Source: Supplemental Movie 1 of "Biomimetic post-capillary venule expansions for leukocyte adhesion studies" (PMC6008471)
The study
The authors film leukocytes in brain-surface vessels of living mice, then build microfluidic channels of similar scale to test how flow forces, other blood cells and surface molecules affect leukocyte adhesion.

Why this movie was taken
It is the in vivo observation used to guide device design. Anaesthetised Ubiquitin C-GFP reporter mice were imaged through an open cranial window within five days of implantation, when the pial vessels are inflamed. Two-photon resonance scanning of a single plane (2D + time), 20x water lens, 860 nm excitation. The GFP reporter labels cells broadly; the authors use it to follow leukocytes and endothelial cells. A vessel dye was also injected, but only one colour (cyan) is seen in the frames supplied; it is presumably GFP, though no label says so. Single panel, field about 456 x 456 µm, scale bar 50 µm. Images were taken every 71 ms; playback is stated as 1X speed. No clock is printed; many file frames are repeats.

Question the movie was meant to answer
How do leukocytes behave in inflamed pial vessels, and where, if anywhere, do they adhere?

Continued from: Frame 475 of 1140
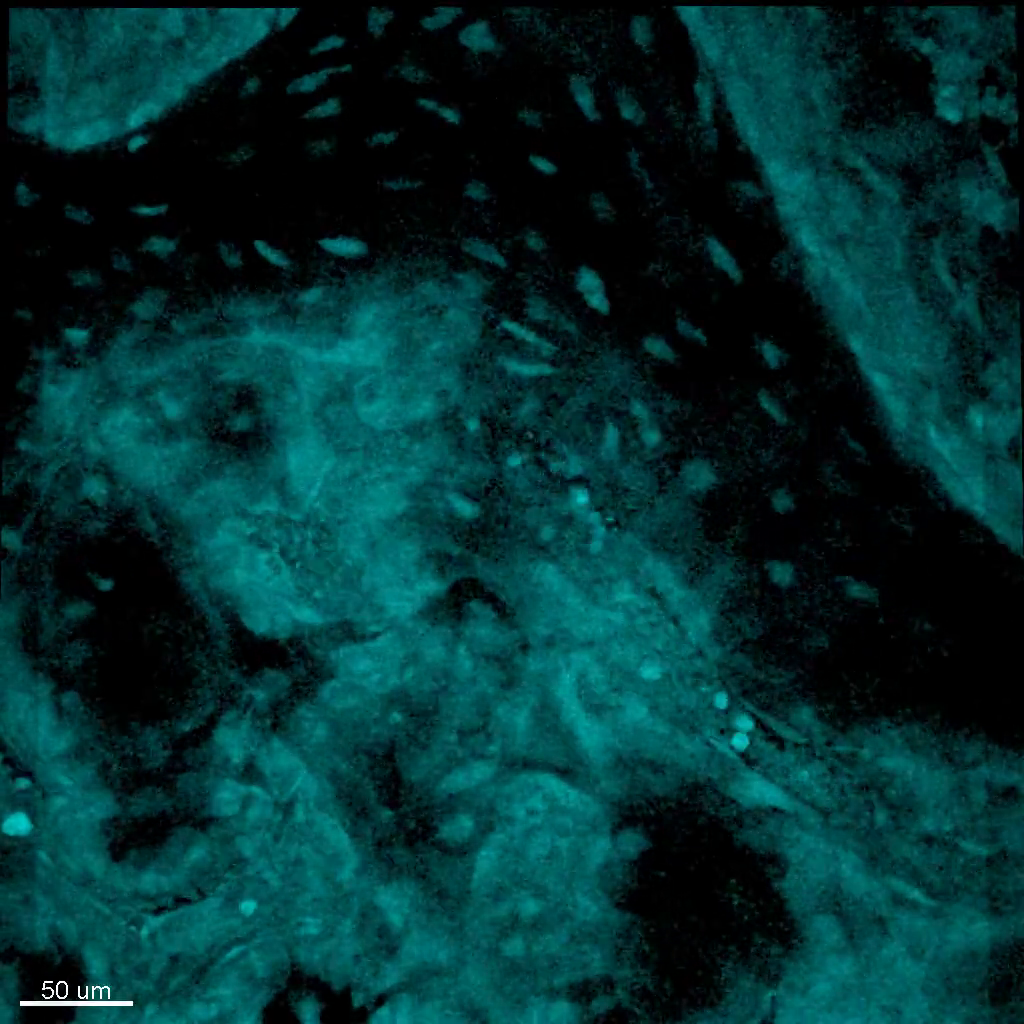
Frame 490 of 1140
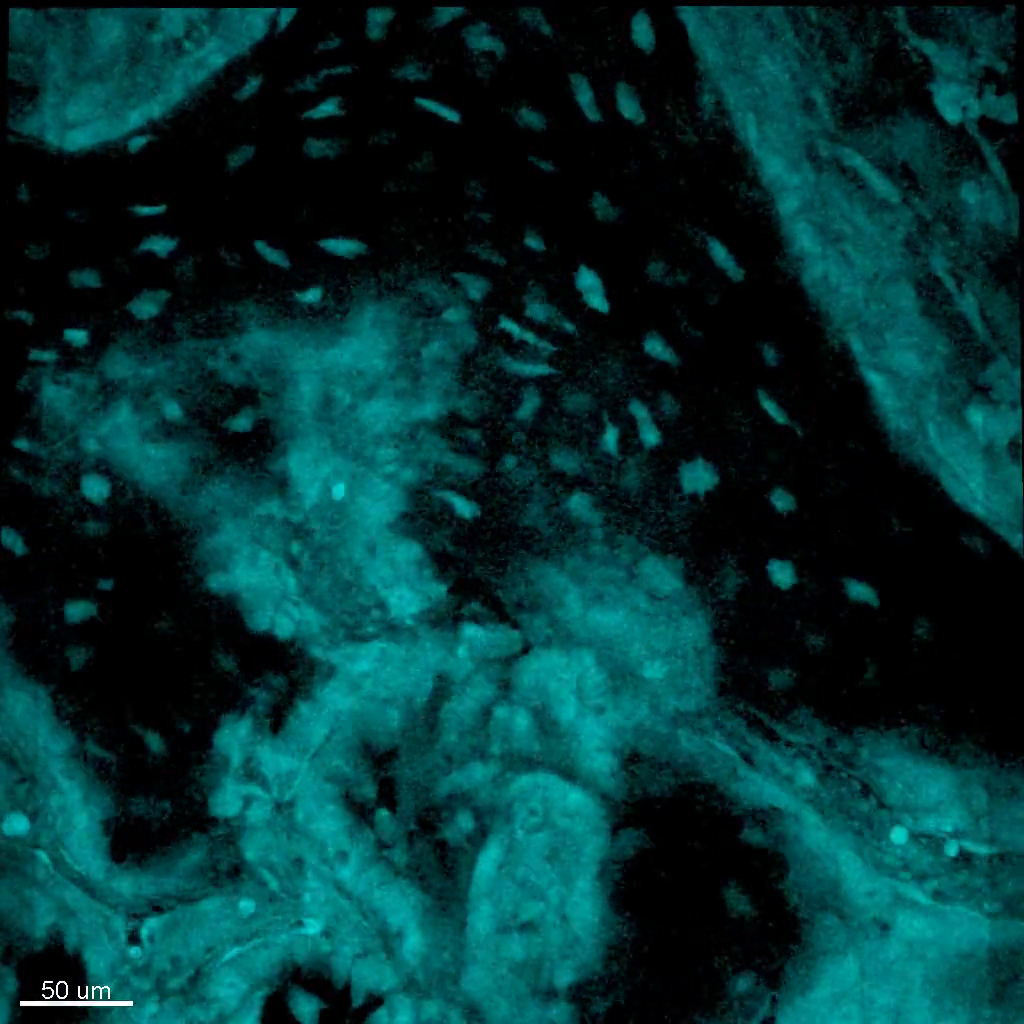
Leukocytes are still travelling through the small vessel, but the imaging plane is leaving the bend, so its apparent emptying says little about release. Around ten cells there at first dwindle to a few dim ones and then none, just as the spindle cells of the dark region above sharpen over the same spot. The partly in-plane downstream stretch still receives bright cells, singly or in pairs at changing places, and ends with two far along the vessel. Traffic therefore continues, with no cell there seen to settle.

Single bright cells also flash up in different places within the hazy, granular area upstream of the bend, probably carried through another small vessel. Two rounded bright cells near other small vessels stay fixed throughout, so they could be arrested or lie outside the blood.

Some spindle cells now look stellate or irregular and point in various directions, which weakens my reading of them all as flow-aligned endothelium and makes meningeal or perivascular cells likelier for some.

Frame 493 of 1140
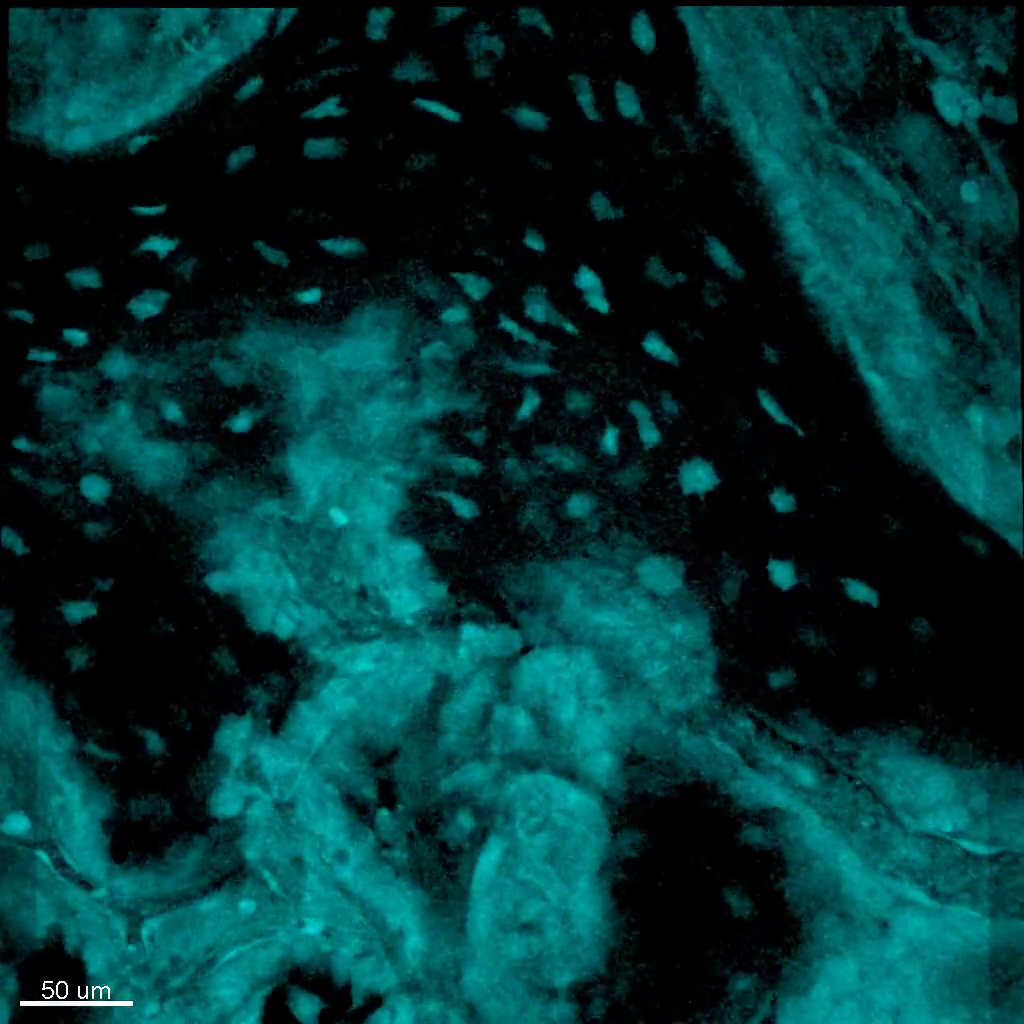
The last leukocytes seen in the downstream stretch are carried away, showing that they were not firmly attached. Two bright cells lay far along the vessel, then both are gone one image later, while the vessel's thin wall line is still in view. They were roughly 30–60 µm from the edge of the field, so the earlier step of 70–80 µm would take them out at once. No cell replaces them, and the bend is still out of plane, so adhesion there cannot be judged.

In the hazy area upstream, a bright cell vanishes, then one appears about 10 µm from the same place, slightly elongated. The surrounding tissue hardly changes, so these are probably two leukocytes following one small vessel that crosses the plane. One cell moving briefly out of focus is possible. The elongation could be squeezing in a narrow lumen or motion during the scan.

The two rounded cells beside other small vessels stay fixed.

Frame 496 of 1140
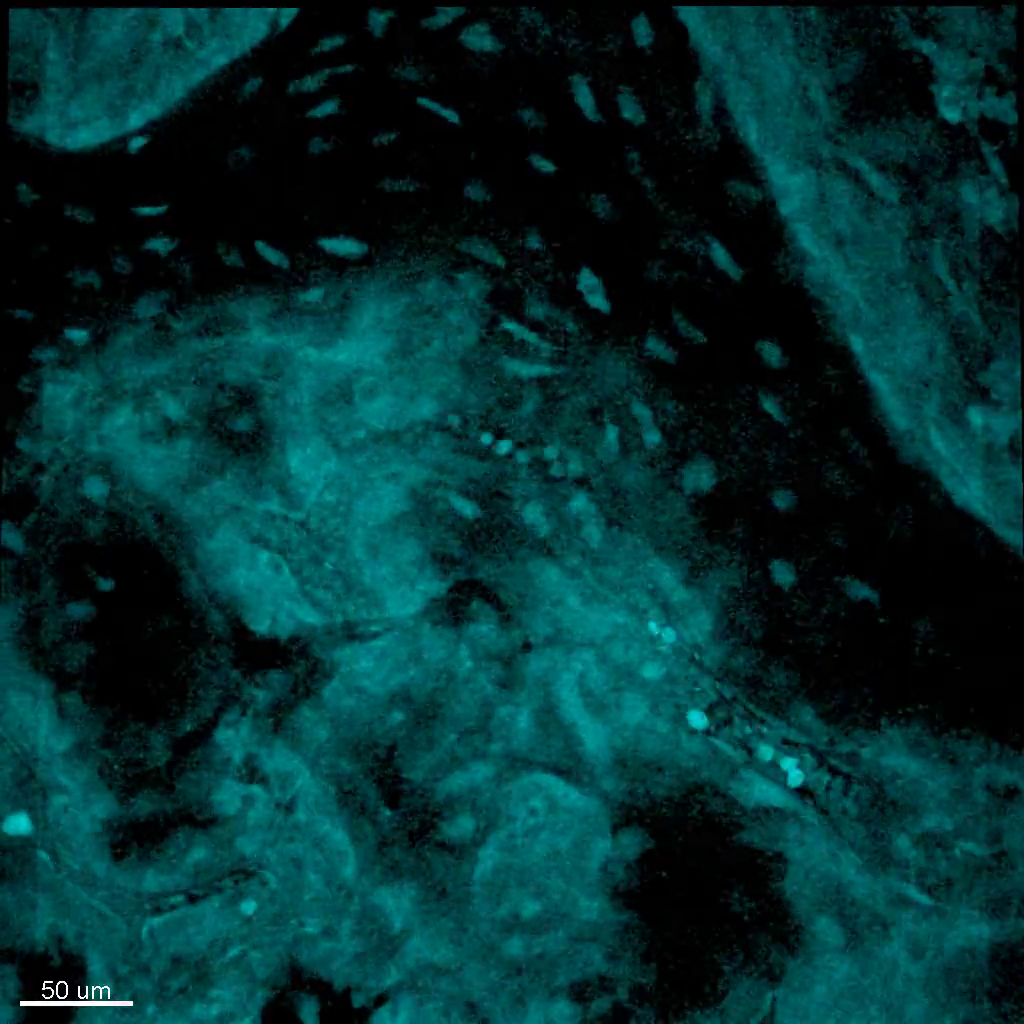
Leukocytes are still crowding the small vessel, and its return into the imaging plane shows that the emptying at the bend was not a true clearance. As the spindle cells dim, four cells appear in the downstream stretch in two loose pairs. One image later, about six cells sit in a broken row at the bend, and another six or so lie downstream, among them a touching pair. Because the bend was out of plane, the row may have been held throughout or have formed from new arrivals, so this shows renewed occupancy rather than adhesion.

Downstream, the trailing pair could have advanced about 60 µm to become the touching pair, somewhat less than earlier steps, but the match is uncertain. The rounded cell beside mid-vessel reappears in its old place, consistent with arrest or a position outside the lumen.

In the upstream haze, a bright cell appears about 30 µm from the last one, then vanishes, supporting transient passage through small vessels there.

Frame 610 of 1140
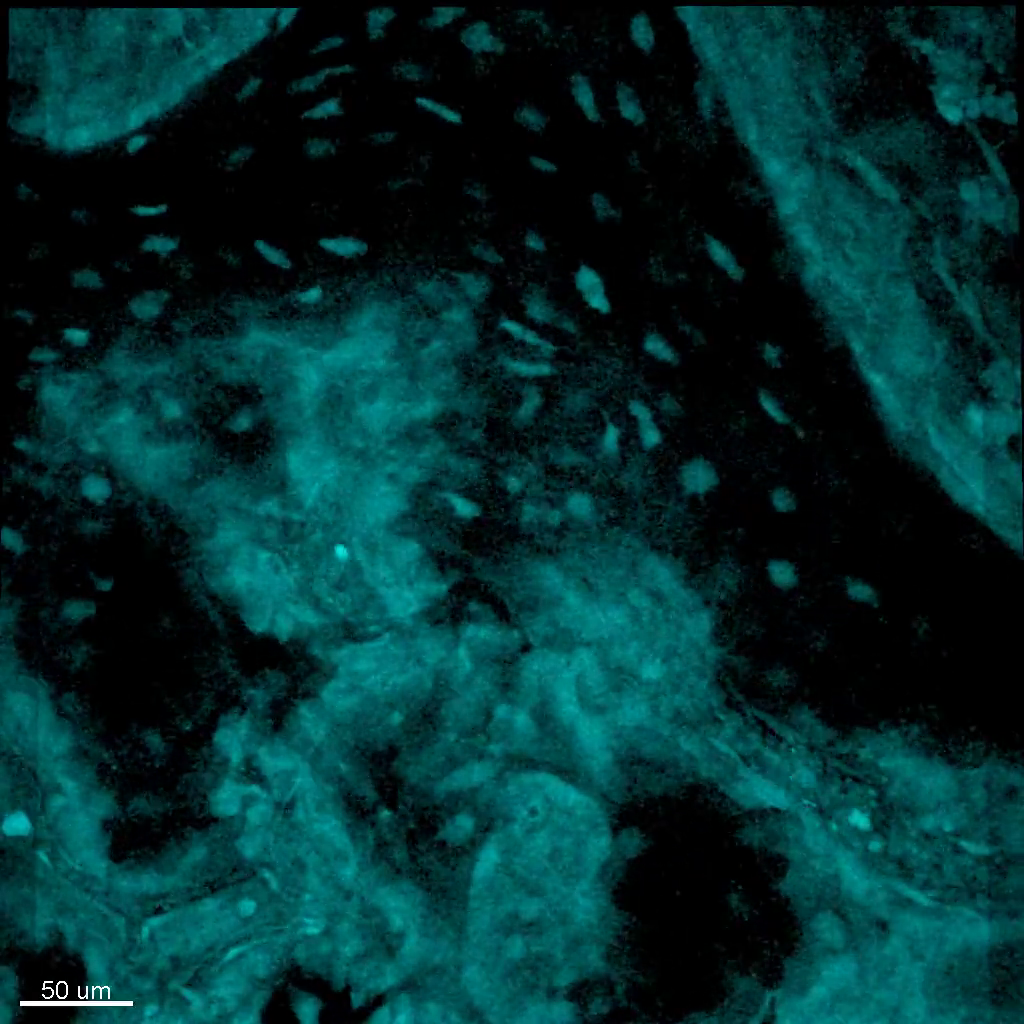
Leukocytes are being fed to the bend through the small upstream vessels, and wall attachment changes from lasting to brief. Three bright cells first lie in a narrow channel leading to the bend while only a few occupy the bend itself; next, about a dozen are strung along it. Some of the first group could be among them, but they cannot be matched.

The outer-wall spot that was occupied before the focus shift is still occupied when the plane returns, and its cell leaves near frame 518. After that the spot is used only in short stays, the clearest a pair that sits there for about half a second around 557–571 while the lumen beside it is nearly clear. Bend occupancy falls to several dim cells, rises to a loose cluster of eight or so, and drops to one or two. Capture is therefore repeated at the same place but mostly short-lived in this stretch, with pulsed delivery probably contributing to the bunching.

Two leukocytes appear elongated in the upstream haze, one beside a granular channel, consistent with squeezing through narrow lumens, though motion during scanning could stretch them. Downstream, cells continue to appear and disappear without building a group.

By the end, the focus has shifted and sharpened the spindle cells, so the bend's final emptiness cannot be read as release. The rounded cell beside mid-vessel remains, faintly, in place.

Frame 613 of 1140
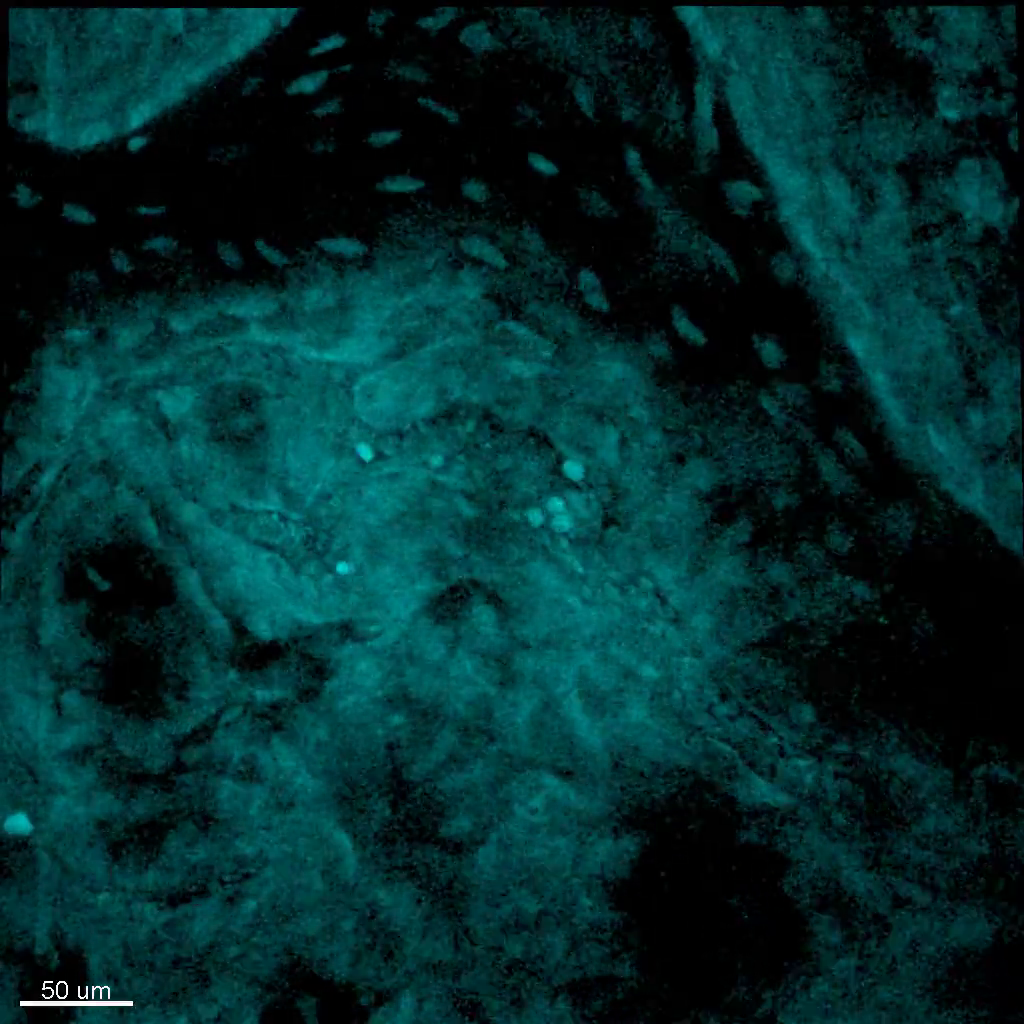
Leukocytes still occupy the bend as its lumen returns to the imaging plane, confirming that its emptiness in my last note was not release. A knot of about four or five cells emerges, blurred at first, and holds nearly the same place in the next distinct image. At about 1 mm/s, freely carried cells would have moved some 70 µm, so these are probably slowed or briefly bound, though two images cannot show firm adhesion and replacement by a similar group is possible. Nearby single cells change position, with one now by the outer side and another at the upstream branches.

Downstream, a bright group vanishes while traces of the vessel wall remain; flow probably removed it, though defocus could contribute.

In the upstream haze, a small bright cell shifts only about 7 µm over two image steps, roughly 50 µm/s if it is one cell. That would fit rolling or slow passage through a narrow lumen; successive cells or an oblique vessel crossing the shifting plane could look similar.

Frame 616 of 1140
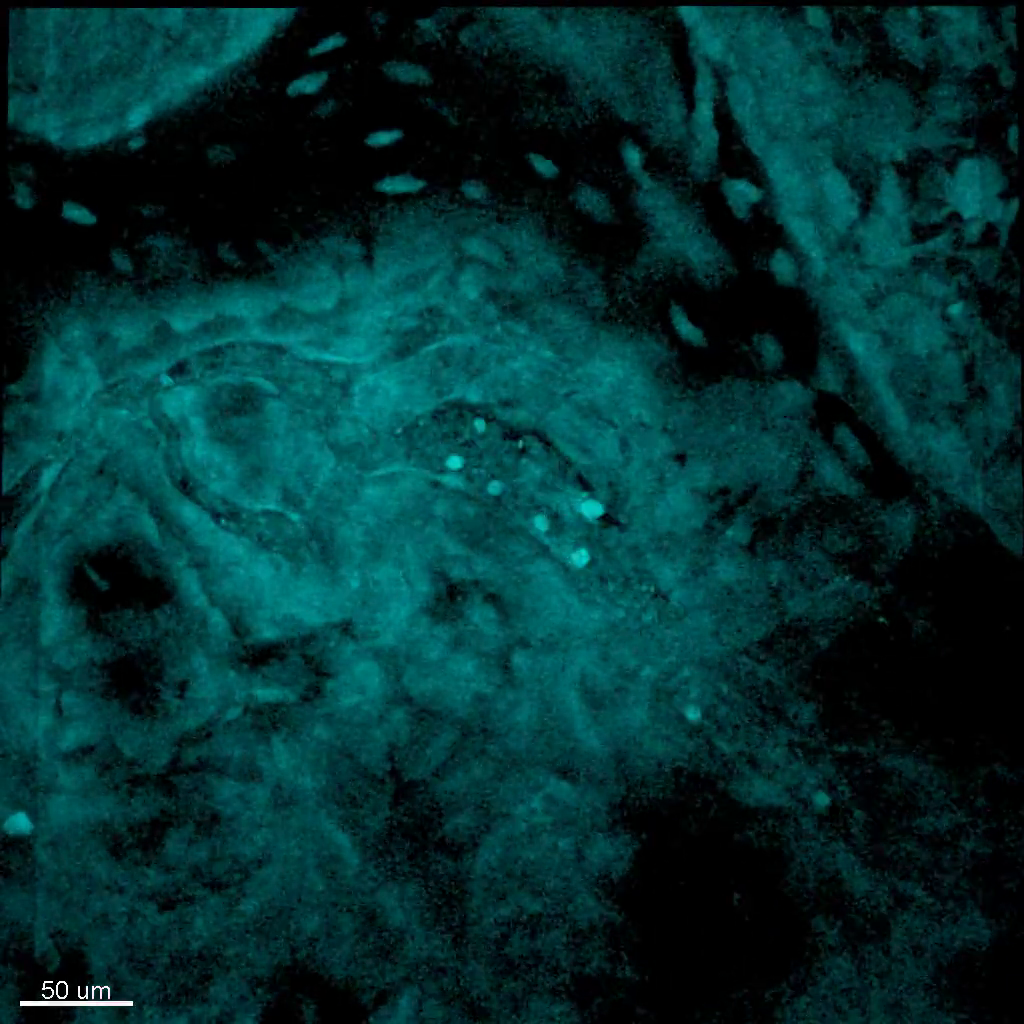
At least some leukocytes at the bend are slowed individually, as rolling would predict. The touching trio loosens: one cell probably leaves, one stays within about 3 µm along one side, and its neighbour appears to creep about 6 and then 13 µm downstream. A cell by the outer wall first holds its place, then probably moves on by about 19 µm. These steps are well below the 70–80 µm of carried cells, which favours short-lived wall bonds over crowded free flow, although an arriving cell could have replaced the outer one.

Behind them, leukocytes keep coming in from the branch mouth, and about six now sit spread apart across the lumen. Two more lie downstream, too uncertain to match.

In the upstream haze, the sharper plane resolves narrow, curving channels with granular lumens. Bright cells show there only briefly, supporting my reading of transit through small vessels.

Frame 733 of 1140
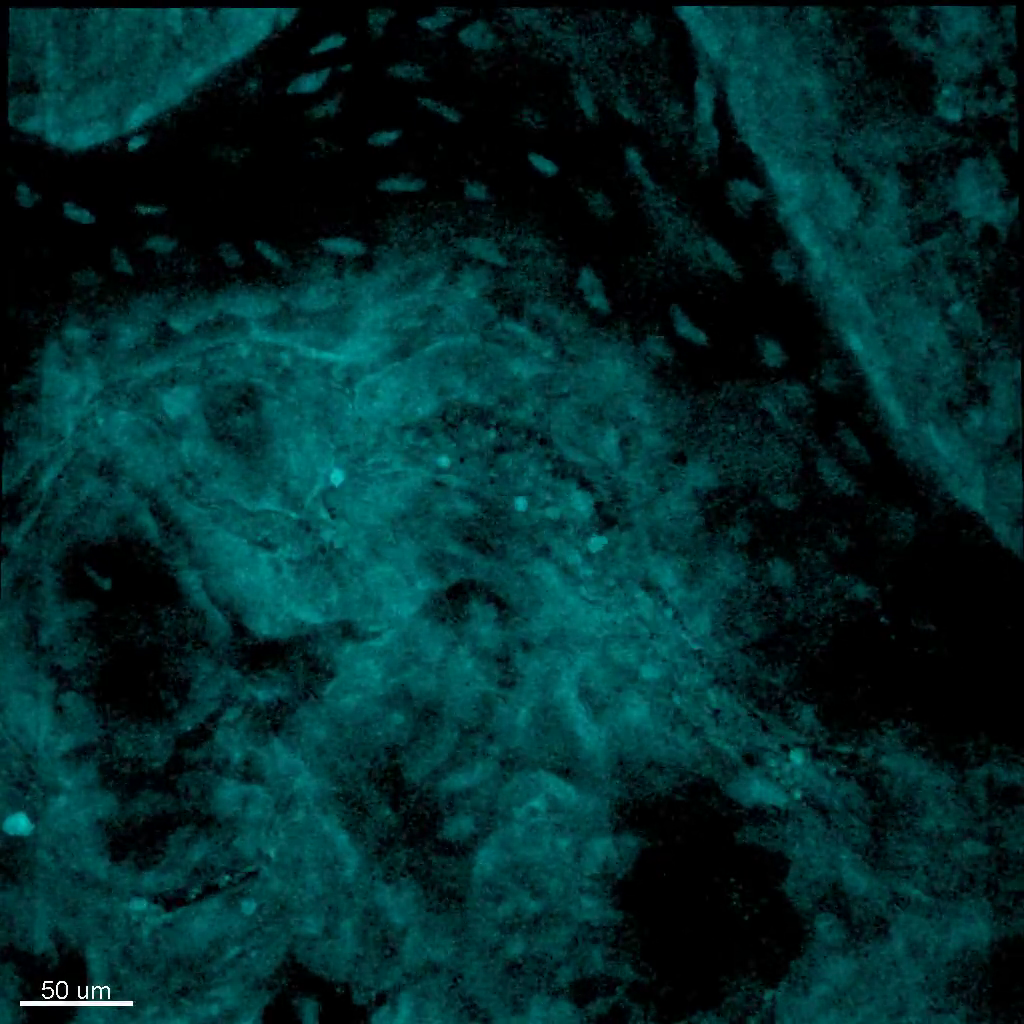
Both walls of the widened bend now hold leukocytes for a second or more, though none accumulate. A touching group of about four or five forms along the inner, downstream wall and creeps forward, one cell by about 19 µm in 1.6 s, roughly 12 µm/s, before the whole group is gone near frame 663. A speed that far below the roughly 1 mm/s of carried cells, kept up in close contact with the wall, is what rolling would produce. At the same time a single cell sits on the outer-wall spot used earlier, from about 637 to 697, about 2 s, with less than 3 µm of movement, and then leaves. Shorter visits follow, and the spot is empty by the end.

Between these holds the bend thins to about four cells. That final thinning is real at the outer wall, because its lumen is still sharp, although some defocus may add to it as more spindle cells come into view.

Downstream, bright cells come and go, and small groups recur near one spot in the narrow stretch beyond the bend, ending with a small cluster. Cells may slow there briefly, but clear images in between argue against lasting arrest. The dim rounded cell beside mid-vessel stays fixed.

